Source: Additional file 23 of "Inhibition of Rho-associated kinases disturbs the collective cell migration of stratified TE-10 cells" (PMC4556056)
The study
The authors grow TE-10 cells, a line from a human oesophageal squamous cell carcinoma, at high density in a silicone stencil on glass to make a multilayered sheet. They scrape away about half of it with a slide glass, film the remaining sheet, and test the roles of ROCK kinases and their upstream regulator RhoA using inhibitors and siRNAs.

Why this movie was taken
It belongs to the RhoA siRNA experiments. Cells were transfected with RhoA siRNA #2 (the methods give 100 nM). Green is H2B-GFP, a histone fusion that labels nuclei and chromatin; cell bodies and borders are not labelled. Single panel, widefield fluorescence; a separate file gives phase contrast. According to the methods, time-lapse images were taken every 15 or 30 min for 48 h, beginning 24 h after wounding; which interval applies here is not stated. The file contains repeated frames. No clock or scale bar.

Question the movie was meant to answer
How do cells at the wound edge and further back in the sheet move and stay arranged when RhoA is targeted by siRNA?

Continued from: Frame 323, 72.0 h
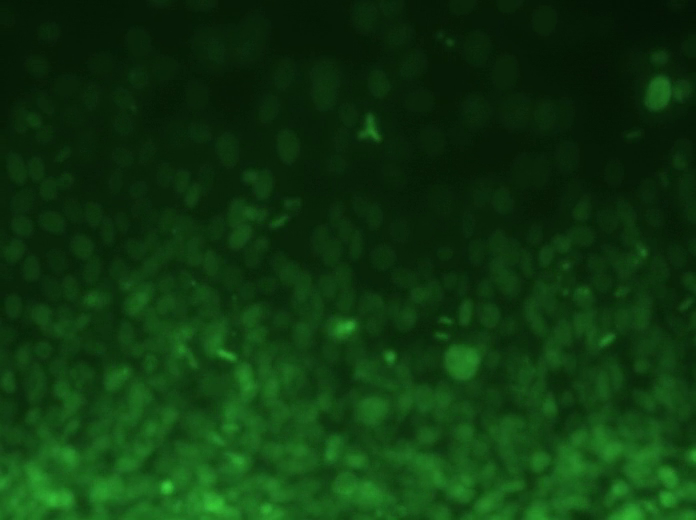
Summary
This stratified TE-10 sheet invades free glass from its front while its rear supplies cells. In other epithelia, edge lamellipodia provide traction and cadherin junctions couple followers, while RhoA-ROCK-myosin II tensions junctions and retracts cell rears. H2B-GFP shows only nuclei; the phase-contrast film of the same field adds cell shape. At 24.0 h, a thin zone several rows deep bordered a crowded multilayer. Front nuclei advanced as a group, lagging in the recess near 37 h, outrunning followers on one flank by 48 h and leaving the filmed area from about 55 h. Forward movement fell to nearly zero at the multilayer, and a large midway nucleus stayed nearly in place for 48 h. Meanwhile, separate nuclei became resolvable where the multilayer had been, so stacked cells probably spread into the thin zone, although GFP fading could contribute. Cells divided throughout, even at the margin, and phase contrast shows several front cells completing cytokinesis. Others died by apoptosis, and some corpses rode on the moving sheet.

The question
Largely answered for one field. After RhoA siRNA, edge cells still advance collectively: front nuclei at 24.0, 33.7 and 44.0 h remain grouped, with neighbour order mostly kept over short intervals. Cells farther back follow more slowly, and the multilayer's edge hardly shifts, so the front thins and spaces out without scattering into single cells. Even the lobed nucleus ahead belongs to a flat cell later bordered by neighbours, and flattened cells span much of the nucleus-free band of 48.0 h. In the study's negative-control siRNA film, the front moves less far between 24 and 48 h (here about 1.3 to 1.8 times as far, depending on the starting time), and the dense multilayer moves forward with it instead of staying behind. This suggests that lowered RhoA lets front cells spread away from the stack, but it is one field each, the sheets start at different densities, and knockdown is not shown.

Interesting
1. Multipolar mitoses arise from cells with more than one nucleus. Two overlapping nuclei at 69.0 h become a three-armed figure that stays unsplit to 72.0 h; a two-lobed nucleus gave another at 63.8 h, which resolved into two masses; a third, at 45.5 h, fragmented. RhoA loss could create binucleate cells, but the negative-control film also has a three-way division from a cell with several nuclei, and many divisions here are cleaved. In p53-deficient tetraploid mouse cells, inhibiting RhoA or ROCK even lowered multipolar mitosis (PMC3208627). The figures are clear, the cause is not. Counts of binucleate cells and multipolar divisions in control and RhoA siRNA sheets, with a centrosome marker, would test it.

2. Mitosis length varies: some plates split within 0.6 h of detection, others hold for 3 to 5 h, and one large cell stays rounded from about 52 to 63 h, then dies. In drug-arrested carcinoma cells engineered so they cannot leave mitosis undivided, death came after about 10 h (PMC4868679). Unattached chromosomes in polyploid cells could hold the checkpoint here, as could GFP phototoxicity. The variation is clear, the mechanism a guess. Measure timing in controls, at lower light and with brief checkpoint-kinase (Mps1) inhibition.

3. The large midway nucleus barely moves as the sheet stretches. It may belong to a strongly adherent polyploid cell, or lie in another layer and let neighbours slide past. Its stasis is clear, its layer unknown. Confocal imaging with membrane and focal-adhesion markers, plus DNA-content measurement, would separate these.

